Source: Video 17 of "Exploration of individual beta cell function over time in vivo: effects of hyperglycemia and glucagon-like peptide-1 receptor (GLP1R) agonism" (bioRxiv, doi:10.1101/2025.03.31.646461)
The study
The authors transplant mouse pancreatic islets into the anterior chamber of the eye of recipient mice and image calcium in individual beta cells of the anaesthetised animals by confocal microscopy, comparing normal, diet-stressed and genetically altered recipients and testing a GLP1 receptor agonist.

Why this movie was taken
It extends single-plane recordings to the islet in three dimensions, in the control condition: an islet in a wild-type recipient on regular chow. Donor beta cells express the calcium sensor GCaMP6f (green, brighter when calcium rises). Magenta is most likely PA-mCherry, a virally delivered protein that became fluorescent in scattered cells and serves as a position landmark, not a calcium signal. Planes are 10-15 µm apart; one volume about every 2 s, for about 4 min (clock at lower right). Single panel, 3D rendering in a box; the viewing angle and zoom change, so the scale bar reads 40 µm at the start and 30 µm at the end.

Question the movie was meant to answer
How does beta-cell calcium behave over time and space across the whole islet volume in a living control animal?

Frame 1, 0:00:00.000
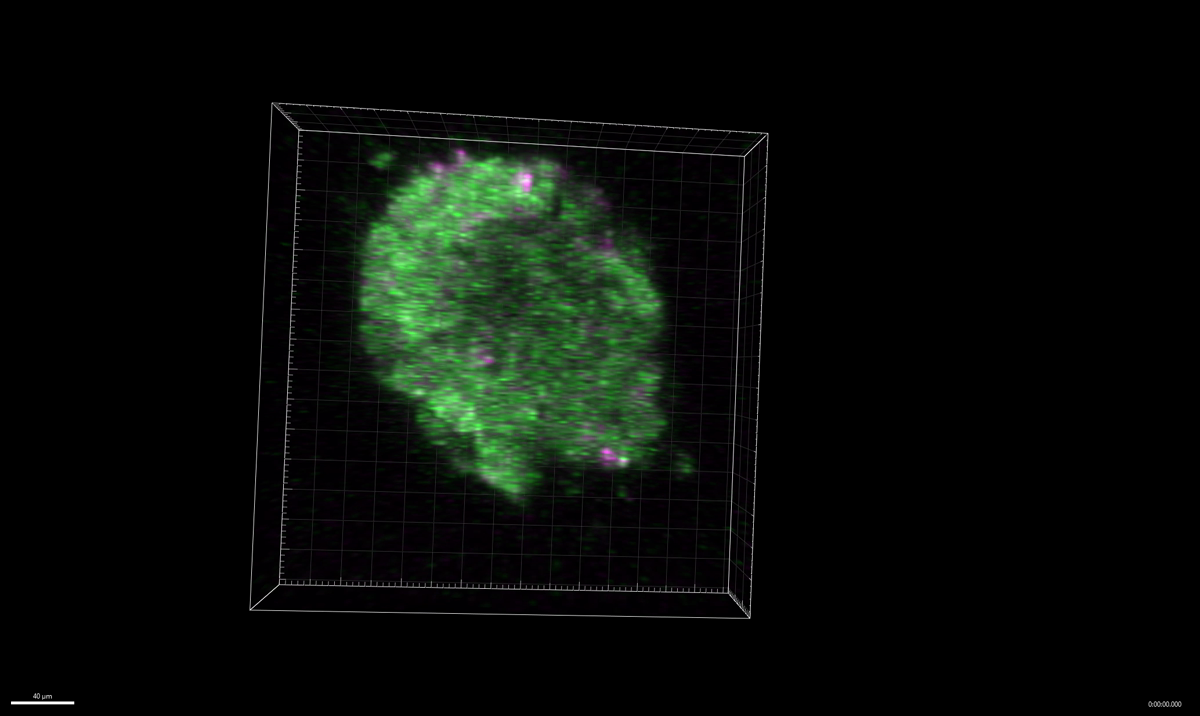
The graft is a mouse islet, roughly 200 µm across, living in the anterior chamber of the eye, where the host's vessels normally grow in and deliver its blood glucose. Its beta cells take up and metabolise glucose; the rising ATP/ADP ratio closes KATP channels, the membrane depolarises, and calcium enters through voltage-gated channels to trigger insulin release. Gap junctions of connexin 36 couple neighbouring beta cells electrically, so in other islet preparations calcium often rises in synchronised pulses or waves. Here GCaMP6f reports that calcium, and repeated volumes will test whether a healthy animal's islet acts as one unit in depth or as separate regions.

At the start, beta cells throughout the islet give detectable GCaMP6f signal, with no single sharply active cluster. The signal is stronger along one flank and the rim and weaker in the core. That could mean lower calcium in the core, but light loss with depth, uneven sensor expression or a vessel-rich region would look the same. One frame therefore cannot say whether these cells are at rest or partly active; only change over time can. A few cells, mostly near the islet's edge, carry the probable PA-mCherry landmark, which should let individual positions be followed.

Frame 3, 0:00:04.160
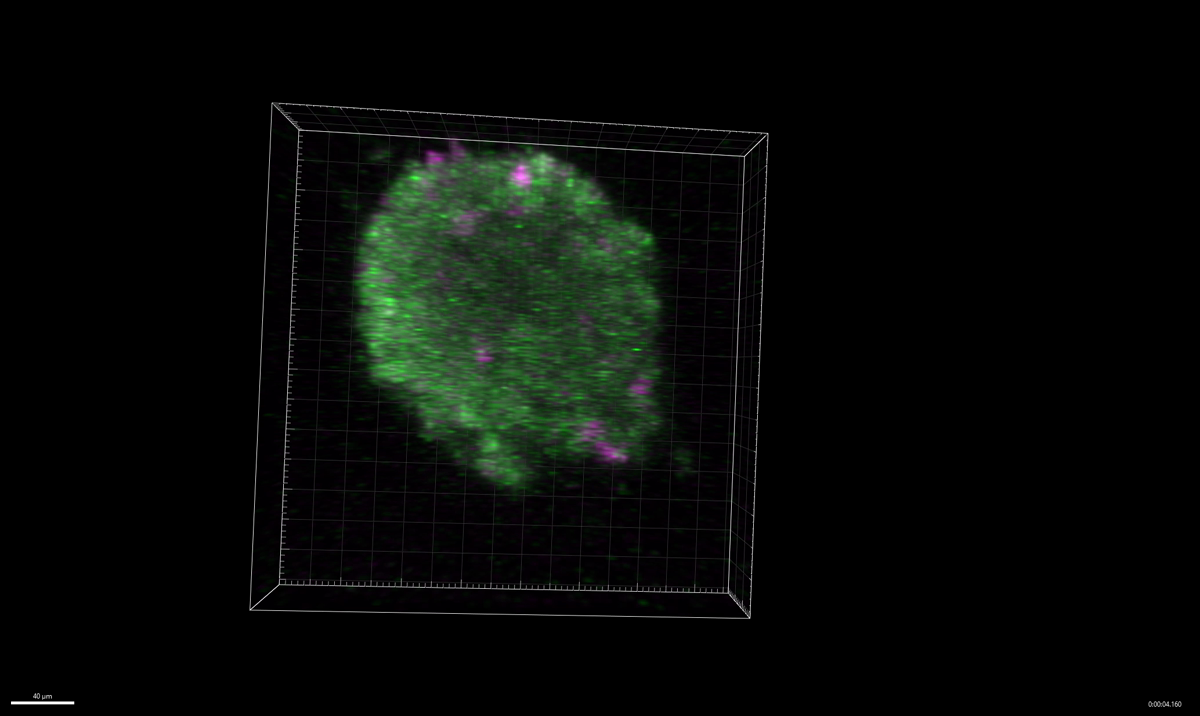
Beta cells across the islet are caught near the crest of a shared calcium rise and then fall together. GCaMP6f signal still climbs until about 2 s, by roughly a third in the lower flank around the landmark cells but hardly at all in the opposite flank, which is already high. By 4 s it has dropped across the islet, leaving that opposite flank the least dimmed. The probable PA-mCherry cells do not fade with it, so a general loss of light is unlikely. The islet's outline shifts slightly between the first two volumes, however, so breathing or eye movement could contribute to the early local differences, and one drop is not yet an oscillation.

If the change is calcium, the starting frame caught the cells strongly active rather than at rest. The likely cause of the fall is the end of an electrical burst: the cells repolarise, voltage-gated channels close, and pumps return calcium to the ER or export it. Connexin 36 coupling would explain why so many cells fall within one roughly 2 s volume, too coarse to show exactly where the fall began.

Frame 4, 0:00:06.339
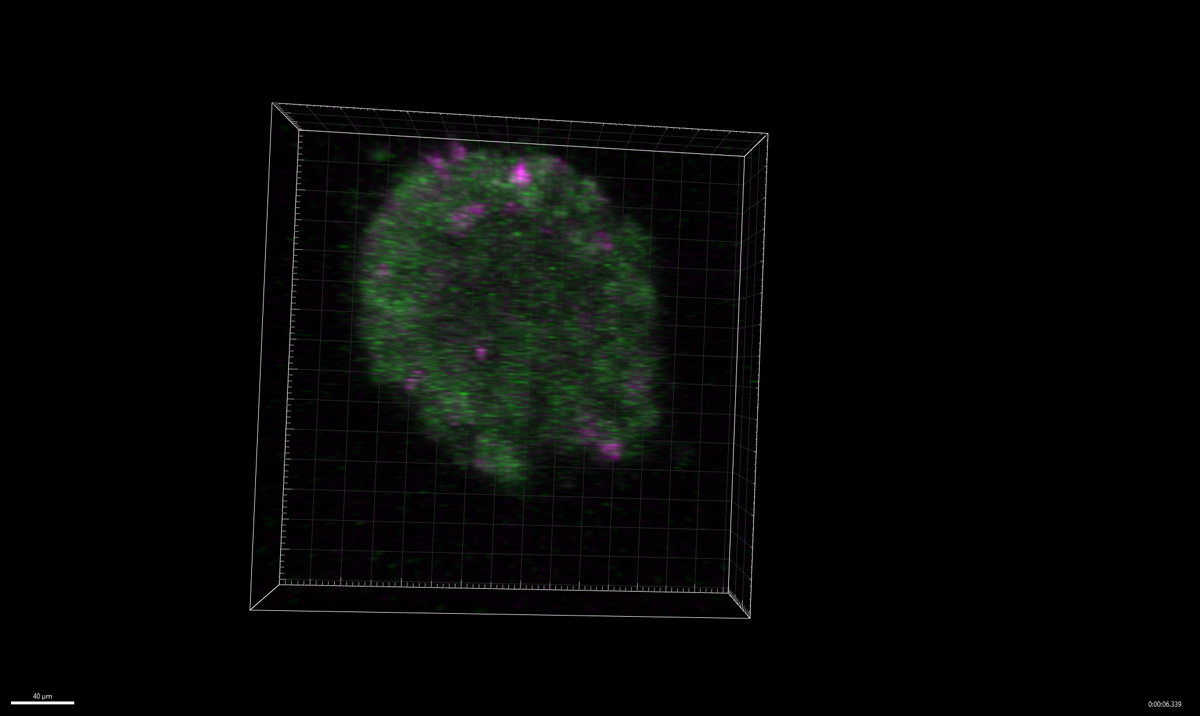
The beta cells keep coming down: calcium appears lower throughout the islet, and the flank that had held its signal longest now dims too, leaving only a faint, fairly even GCaMP6f level. The fall now spans two successive volumes and most of the islet, which strengthens the reading of a shared return toward baseline, with the bright flank finishing last.

GCaMP6f itself releases calcium in well under a second at body temperature, so a decline lasting several seconds probably reflects the cells: repolarisation staggered between regions, then slower clearance by SERCA and plasma-membrane pumps, perhaps while the ER leaks calcium back. Connexin 36 coupling would keep the lagging flank close behind its neighbours.

The probable PA-mCherry landmarks persist while GCaMP6f falls, arguing against general light loss. More of them now stand out, at least partly because the calcium signal over them has faded, so their appearance need not mean that the tissue has moved.

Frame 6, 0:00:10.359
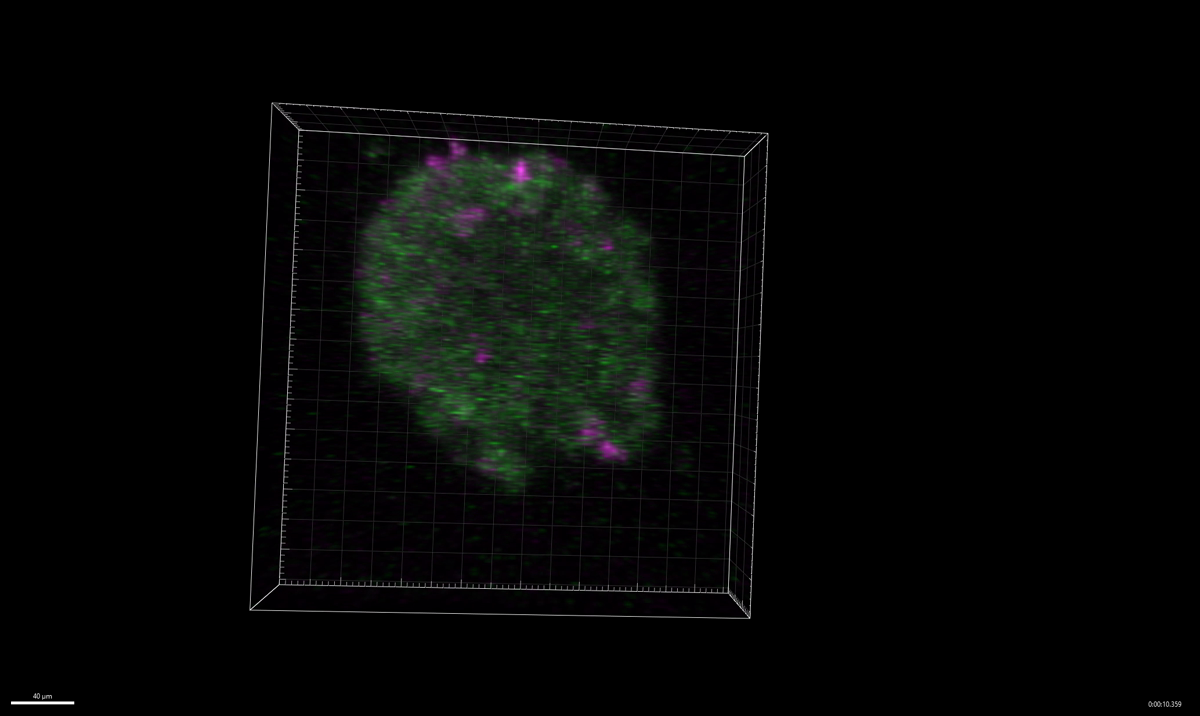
The beta cells have stopped falling and now sit in a low-calcium phase together: GCaMP6f stays faint and nearly even across the islet for about 4 s, with no cell or region starting a new rise. The drop was therefore quick and then levelled off, which fits calcium reaching a floor better than bleaching, which should keep eroding the signal.

In other islet preparations, such silent intervals follow a burst: potassium conductances, including KATP channels, hold the membrane below the threshold of voltage-gated calcium channels, while the ER slowly releases the calcium it took up. Probably something similar is happening here, with connexin 36 coupling letting quiet neighbours restrain any cell that tends to fire early. The signal is too grainy to exclude small single-cell events, however.

The probable PA-mCherry landmarks largely keep their places, so the slight flicker at the islet's lower tip is probably noise or small movement. Whether this is a pause between pulses depends on a second rise.

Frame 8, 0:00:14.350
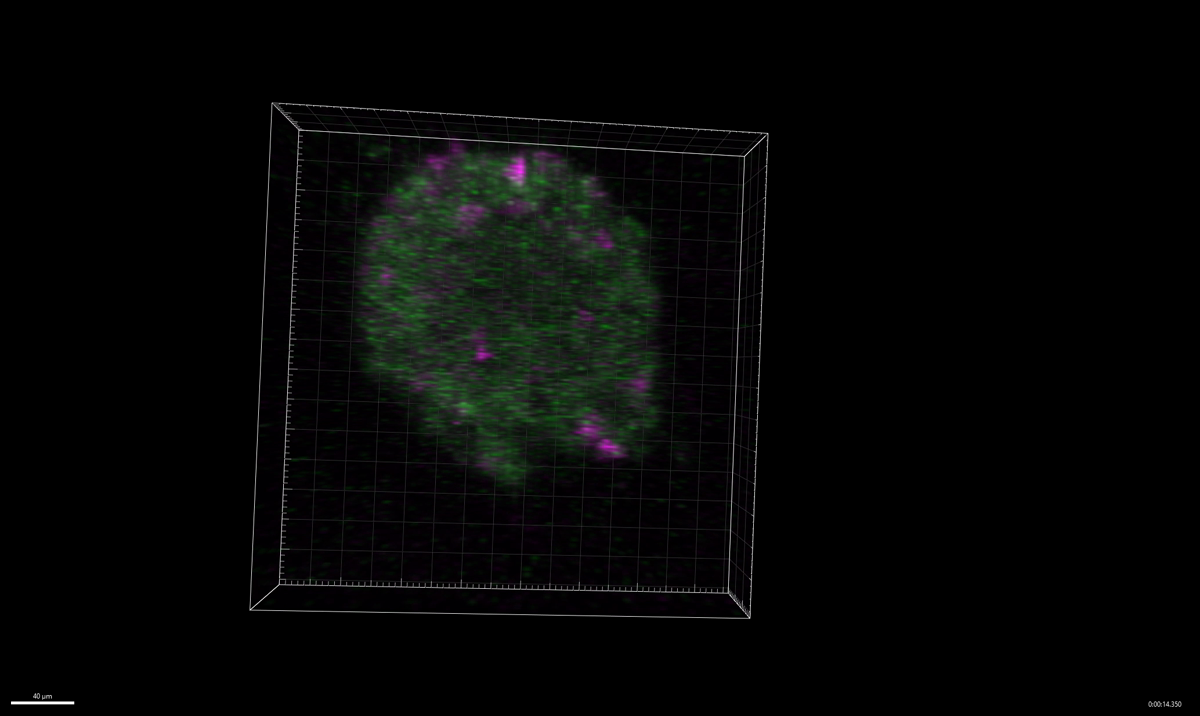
The beta cells stay in their shared low-calcium phase. GCaMP6f is faint and patchy across the islet, perhaps marginally lower than 4 s ago, and no cell or neighbourhood starts a rise that outlasts one volume. Quiet has now lasted about 8 s since the fall ended, on the flank that dimmed last as well as elsewhere, so no region has visibly broken away from the rest.

The length of this pause will help show what sets it. In other mouse islet preparations, fast bursts recur within tens of seconds and are attributed mainly to calcium- and ER-dependent potassium currents, whereas slow oscillations take minutes and follow metabolic swings in ATP/ADP acting on KATP channels. Eight seconds fits either.

The probable PA-mCherry cells keep their relative positions, with small changes in shape and strength that suggest slight tissue movement, so the remaining fine differences in GCaMP6f are not reliable single-cell activity.

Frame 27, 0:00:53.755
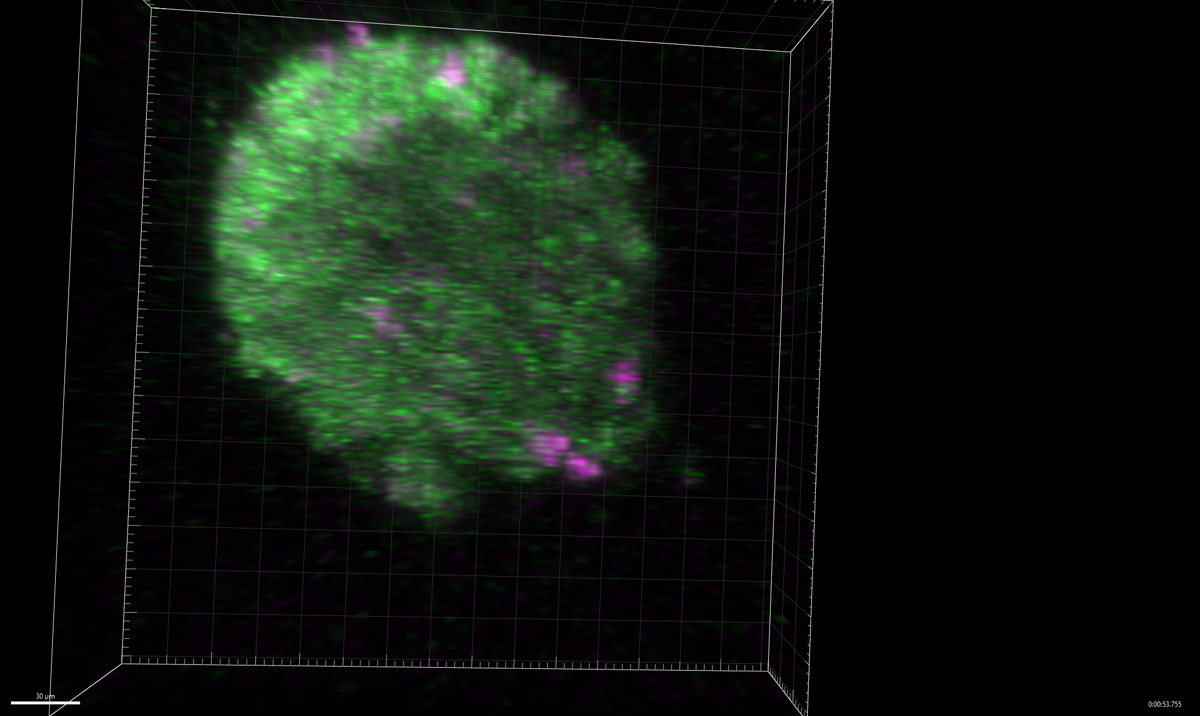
The beta cells have resumed firing, with three calcium pulses since the opening fall, and the pulses cross the islet as waves. At about 16 s GCaMP6f rises in a patch roughly 90 µm across, reaching from the rim at the paired PA-mCherry landmarks toward the centre; by 18 s it has spread over most of the islet, and at 20 s the opposite flank is highest. A second pulse comes at about 33-37 s, though the volume is drawn only thinly then. After about 8 s of quiet the third starts at about 50 s on the paired-landmark side, with a sharp border against still-quiet cells, and by about 52 s nearly the whole islet is active. Now the first half has dimmed while the opposite flank stays bright, so recovery follows the same path.

The front moves at roughly 35 µm/s in the first wave and at least about 45 µm/s in the latest, though projection and sequential plane scanning blur it. That is the same order as the roughly 90 µm/s of beta-cell waves in pancreas slices [PMC8139480], and fits current spreading through connexin 36 as each cell depolarises and opens its calcium channels.

The opening frames now look like the crest and fall of a similar wave, since the same flank faded last. Onsets about 17 s apart, with each region high for only about 4 s, favour fast electrical bursting over slow metabolic oscillation.

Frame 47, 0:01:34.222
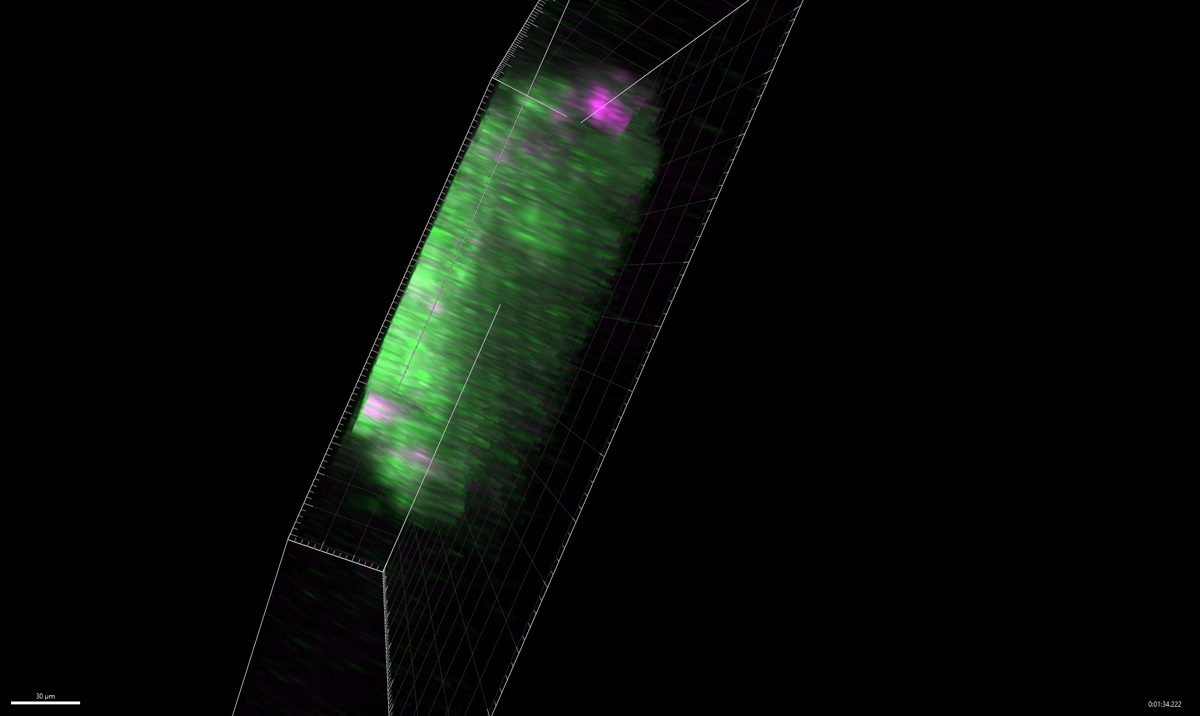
The beta cells are pulsing repeatedly, and the waves keep starting in the same part of the islet. Pulses begin at about 66, 80 and 92 s, each time in the half with the paired PA-mCherry landmarks. The first two span nearly the whole islet about 2 s later and leave the opposite flank last to dim. After roughly 4-6 s of shared quiet, the third lights the starting half and by now is only beginning to reach the end with the lone landmark.

This repeated origin suggests a stable pacemaker region, probably more excitable or metabolically active cells that reach threshold first and recruit the others through connexin 36. Onsets 16, 14 and then 12 s apart further favour fast bursting, perhaps ended each time by calcium-dependent potassium currents, though a slow metabolic rhythm could still modulate it.

Seen nearly edge-on, cells toward one face are much brighter. Because the wave is still crossing, those cells are probably just ahead of the others; light loss with depth could add to the difference, so it does not show that deeper cells are less active.

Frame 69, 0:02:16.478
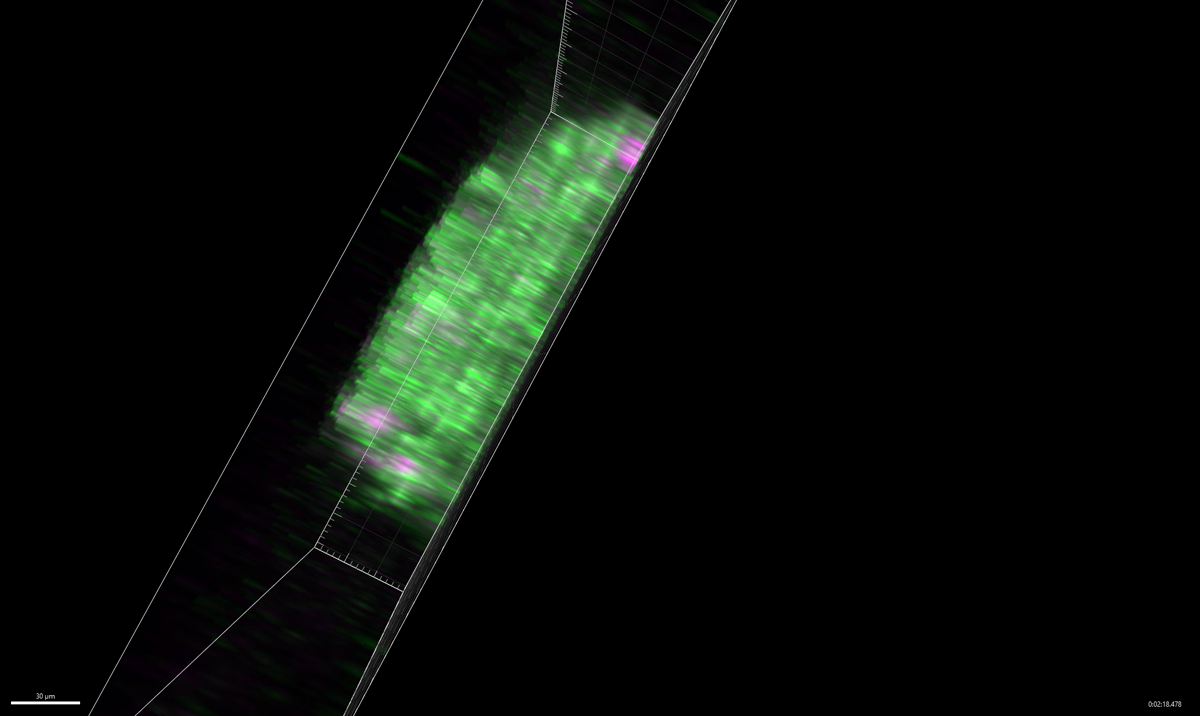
The beta cells are still firing as a single coupled unit, and the pacemaker region has kept its place. After the wave under way at 1:34 sweeps on to the lone-landmark end, three more pulses begin, by the movie's own clock, at about 1:48, 2:00 and 2:16. Each rises first on the side with the paired PA-mCherry landmarks, against a sharp border, and covers most of the visible cells over the next one or two volumes, reaching the end with the lone landmark last. By 2:18 nearly all visible cells are active again. Regions rise within one or two volumes and recover more slowly.

The starts are 16, 12 and 16 s apart, so the islet keeps a beat while individual pauses vary by a few seconds. Three successive pulses peak within about 10% of each other in nearly the same view, with no run-down. Whatever resets the cells, perhaps calcium-activated potassium current plus ER refilling, therefore restores them fully each time.

In this nearly edge-on view, activity begins toward one face and peaks about 2-4 s later toward the other. The wave therefore probably crosses the islet's thickness too, although a slight tilt mixes depth with width.

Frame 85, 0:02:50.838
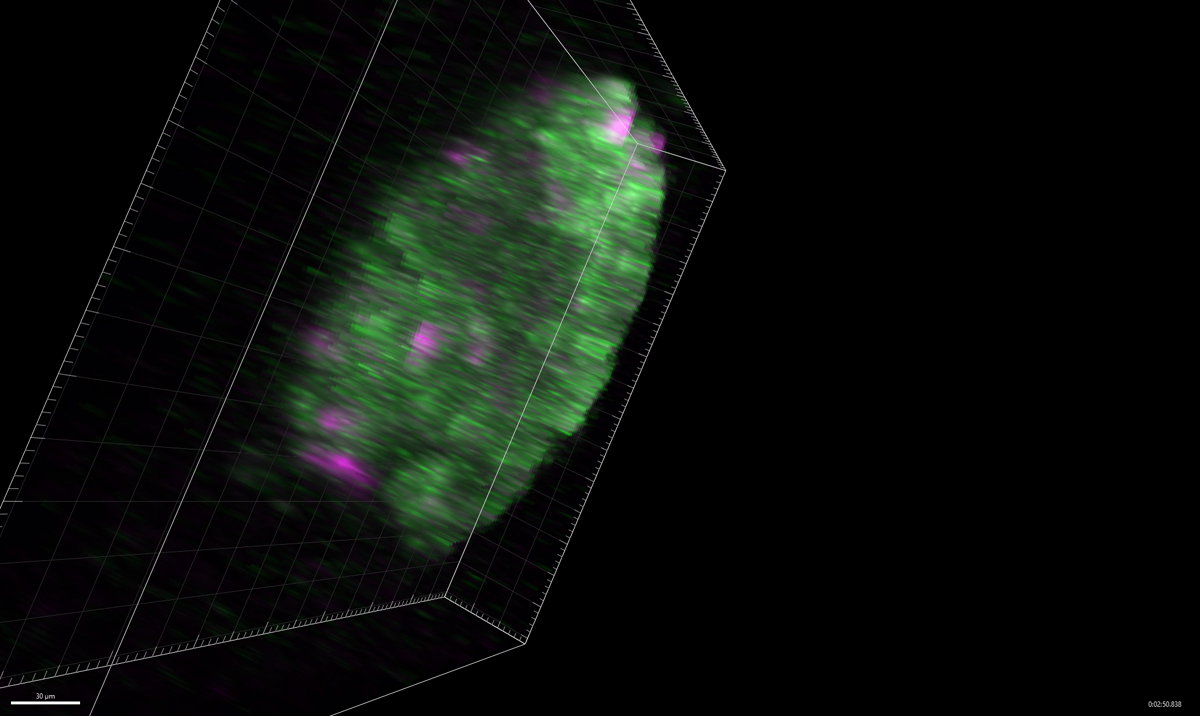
The beta cells complete two more coupled waves, and the turned view shows that they cross the islet's width and probably its thickness as well as its length. At about 2:30 GCaMP6f rises in a narrow strip along the flank with the paired landmarks; most cells are active by 2:32, and by 2:36 only a tail remains near the lone PA-mCherry landmark. After about 6-8 s of shared quiet, the next rise comes at about 2:46 along the same flank, strongest near a third landmark midway along it, while the far side stays quiet. Nearly the whole islet is active 2 s later. Now the starting flank has recovered, leaving calcium high along the opposite rim and near the lone landmark.

The brightest part of the early activity lies some way along that flank, so the pacemaker probably includes cells between the paired and third landmarks rather than only those at the edge, although overlap in projection limits certainty. Starts 14 and then 16 s apart again suggest stable bursting carried through connexin 36.

The dark notch beside the paired landmarks is probably the gap in the islet's outline between them and a small protruding lobe, not a group of silent cells.

